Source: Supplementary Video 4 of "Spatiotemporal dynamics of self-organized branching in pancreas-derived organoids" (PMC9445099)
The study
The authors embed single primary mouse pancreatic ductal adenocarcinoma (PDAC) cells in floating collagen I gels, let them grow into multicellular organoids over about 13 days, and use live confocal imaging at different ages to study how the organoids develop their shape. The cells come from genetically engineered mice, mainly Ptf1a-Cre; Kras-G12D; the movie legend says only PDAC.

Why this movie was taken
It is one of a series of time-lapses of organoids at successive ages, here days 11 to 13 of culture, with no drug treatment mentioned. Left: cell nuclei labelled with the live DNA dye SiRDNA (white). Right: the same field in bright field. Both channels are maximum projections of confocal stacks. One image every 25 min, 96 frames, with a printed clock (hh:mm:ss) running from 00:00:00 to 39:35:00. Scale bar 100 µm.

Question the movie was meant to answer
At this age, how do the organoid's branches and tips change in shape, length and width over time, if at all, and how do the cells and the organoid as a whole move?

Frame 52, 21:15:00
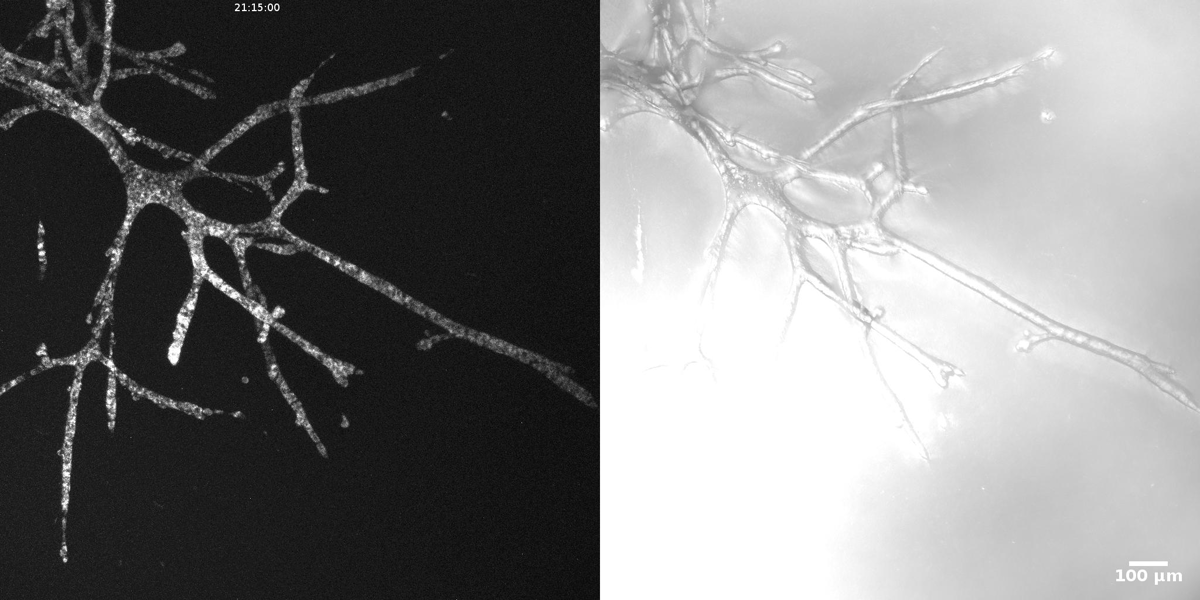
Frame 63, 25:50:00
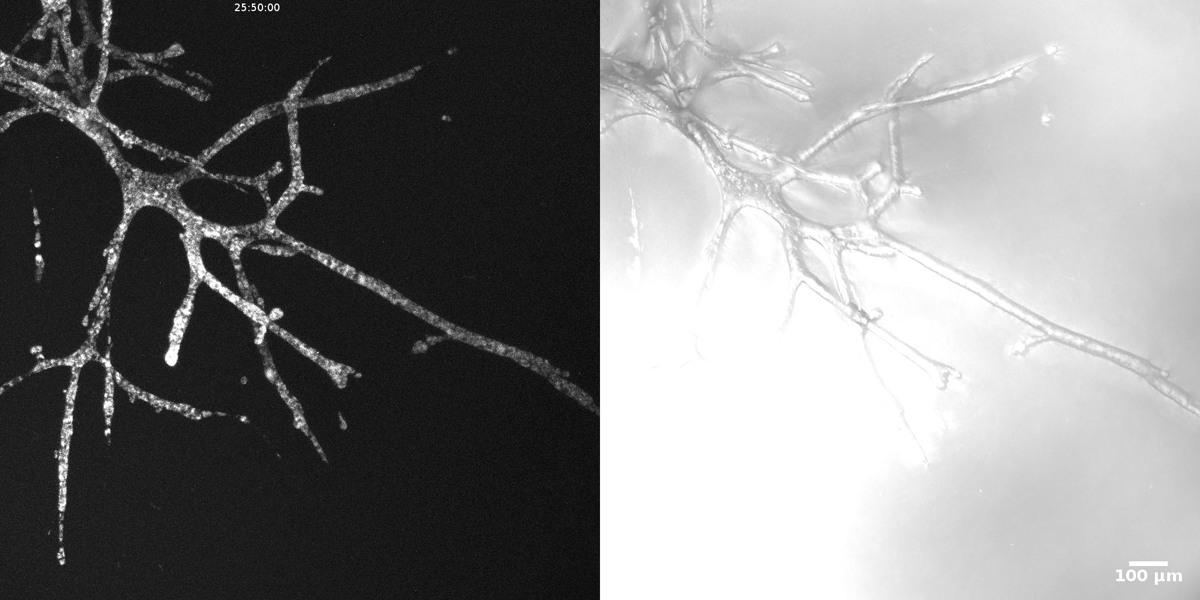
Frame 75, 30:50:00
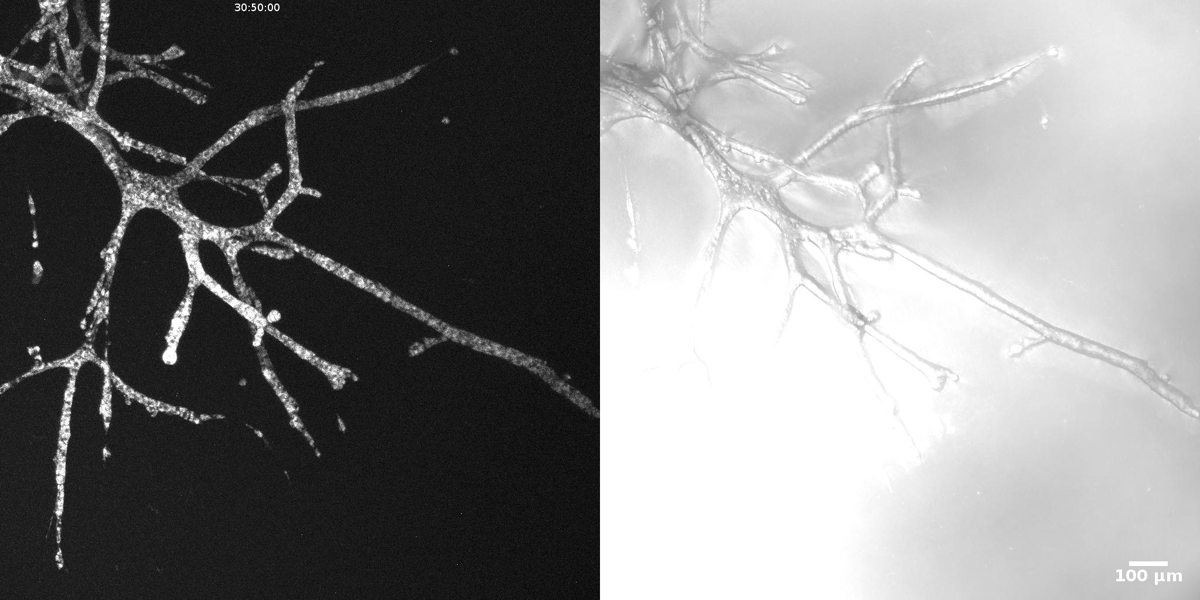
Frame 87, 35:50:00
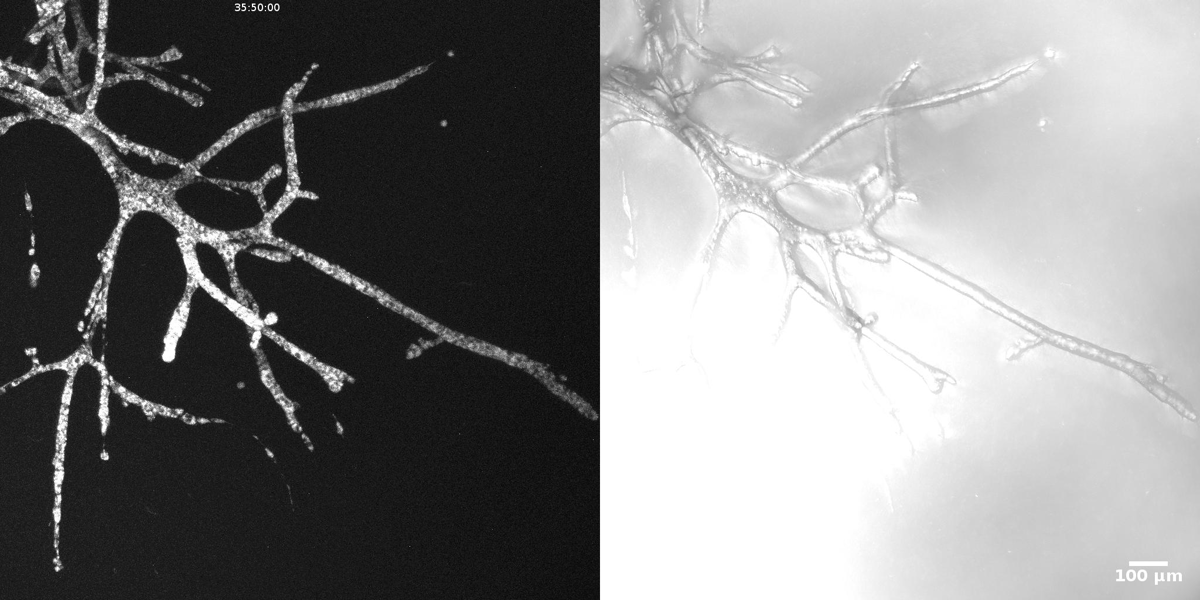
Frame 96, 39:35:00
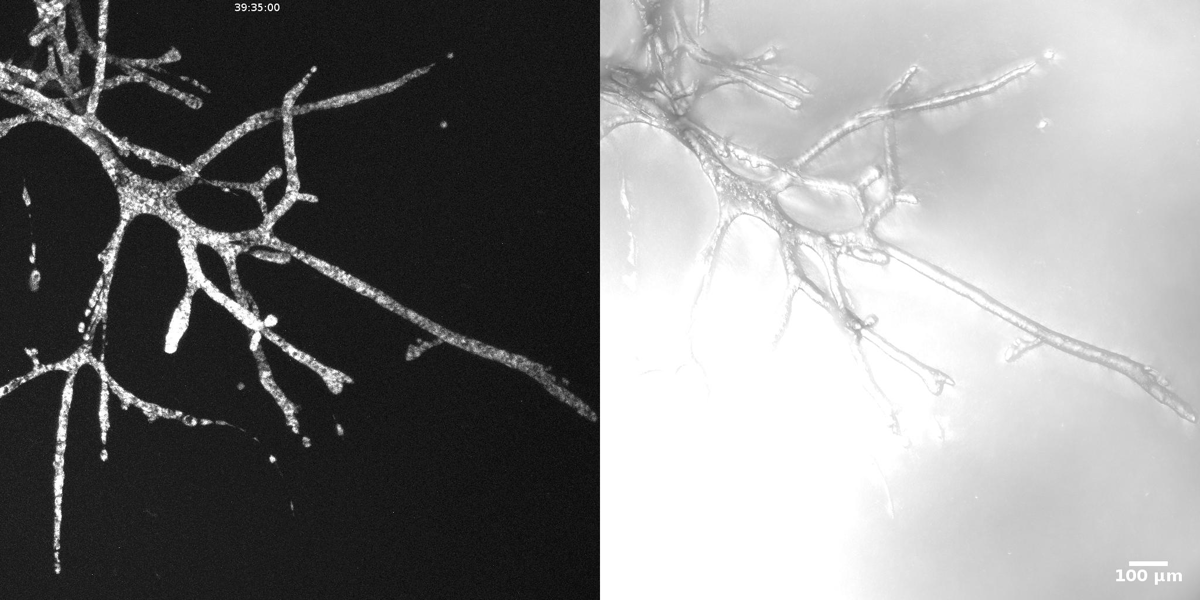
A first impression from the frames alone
Two branch ends converge in projection, and one retracts as the other's leaders arrive. Seen: sparse nuclei run far ahead of the curved cord along its arc, toward the end of the lower central branch. That branch first advanced slightly, then withdrew from about 29 h, when the outlying nuclei were already near it, and it left a spaced nucleus behind. The notes treat these as two unrelated branch ends. Inference: the leaders may follow collagen tracks aligned between the two ends, with the retraction being contact repulsion, a change in shared fibre tension, or an attempted bridge between branches. Alternatives are coincidence, different depths, or that some 'leaders' are really cells shed by the retracting branch.

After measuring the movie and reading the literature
Branch retracts as a neighbour's cells pass by
In one pancreatic tumour organoid, detached cells from one branch run past a neighbouring tip, never nearer than about 80 µm in projection, shortly before that tip pulls back; with only one such pair, and another branch retracting more slowly with no visitor, the link is most likely coincidence but is untested.

Both events that the first reader linked are real, but the link rests on one pair in one organoid. Tests that would decide it cannot be run: the movie has no depth, no collagen image and no second pair.

In this PDAC organoid at days 11-13, a curved branch sends small, drawn-out nuclei far ahead of itself. The foremost is already detached at frame 34, 15 h before the neighbouring central branch retracts, and later ones follow the same arc, so they were not shed in that retraction. It rests, runs about 103 µm in 4 h, pauses, and moves on. It does not converge on the central branch: it stays about 80-100 µm from the flank from frame 34 to 76, is never nearer than about 95 µm to the tip, and then passes the end. Labelled cells do not touch; thin protrusions would be invisible.

The central tip peaks at frame 70 and then withdraws 69 µm relative to the gel, 63 µm uncorrected. A neck forms behind its terminal nucleus, which is pulled back too.

The other tips cut both ways. Relative to the gel, all 6 others stop or recede by about frame 75, and 1 of 6, with no visitor, recedes some tens of micrometres. That favours a change across the field. But 5 of 6 only stall, and the visited tip alone retracts abruptly, 38 µm in 2.5 h, starting 1-2 h after the leader draws level. This is faster than the branch rates in Fig. S5b, though Fig. S5g includes one faster withdrawal. Tapering of the central branch from about frame 60 coincides with the leader's run rather than clearly preceding it.

The paper already reports branch retraction, contraction, and tips that move out and back in this phase, and mentions detached migrating cells. I found nothing there on neighbouring tips. Movie S11 shows a retracting branch with no visitor; it may be the bright branch here, but image matching did not confirm that. The nearest repulsion result I opened is kidney self-avoidance, where tips stop about 30 µm apart, a different range and response.

I judge coincidence most likely, about 70%. Contraction as the driver is inferred from the paper, not measured. A tension change carried through collagen stays open at about 12-15%. Original z-stacks, reflection imaging, and reversal times of many tips scored against neighbour distance would test it.

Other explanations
1. Shared fibre tension or another matrix-borne signal (about 15%). For: the timing, the abruptness unique to the visited tip, and collagen alignment ahead of a day-10 thickening branch in Fig. 3a. Against: one pair; B recedes unvisited; no collagen imaged here.

2. Contact repulsion (about 5%). For: timing. Against: labelled nuclei stay at least about 80 µm apart in projection, and depth only adds to this. Nuclear dye cannot show thin protrusions.

3. Attempted bridge (about 2%). Against: leaders pass and the distance grows to about 60 px.

4. Leaders shed by the retracting branch (about 2%). Against: the first is seen ahead of the curved cord 36 frames (15 h) before retraction, and later ones follow the cord's arc. The first one's origin before frame 34 is not seen.

5. Artefact of drift, focus or dye (about 3%). Against: the retraction is nearly the same raw and corrected (-63, -69 µm), with a visible neck. The nuclear signal brightens through the movie, so first appearance of dim leaders is uncertain.

About 3% is left for causes not listed.

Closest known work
PMC9445099 (source, opened): nearest. Same organoid system and phase; retraction, contraction and detached migrating cells. What is left as new is only the one-off timing between a passing leader and a tip's retraction.

PMC8115695 (passages opened): human mammary organoids in floating collagen, branches under tension, non-continuous contractions, branch contraction after laser cuts of the matrix. Same mechanics; no neighbour effect in the passages read.

PMC4448276 (passages opened): kidney collecting-duct tips slow and stop about 30 µm apart, with BMP7-dependent self-avoidance, on 82 observations. Differs: closer range, arrest rather than withdrawal, different tissue.

PMC12176653 (passages opened): PDAC branched organoids; nothing on this in the passages read.

PMC5610190 and PMC4058079: listing only, not opened. Tip termination in branching; EphA cell-cell repulsion.

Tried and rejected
- Low-threshold leader tracking caught noise in some frames (48, 50, 52, 56, 57, 61, 67, 77, 94); ignored and checked by eye.
- Branch B's first track jumped to about -125 µm when the cord entered the box; remeasured.
- Identity of the S11 branch with branch B: looks alike by eye, with the same 96 frames at 25 min, but template matching FAILED to confirm it (best 0.227 against a median of 0.214). Treated as likely, not shown.
- S11 tip: the automatic trace goes from 252 to about 238-240 px over frames 56-96, roughly 20 µm raw; it may include the path ahead of the tip, and frames by eye suggest more.
- Earlier claim that tapering clearly precedes the approach: withdrawn.
- Bright field is saturated over the curved cord, so depth could not be judged.

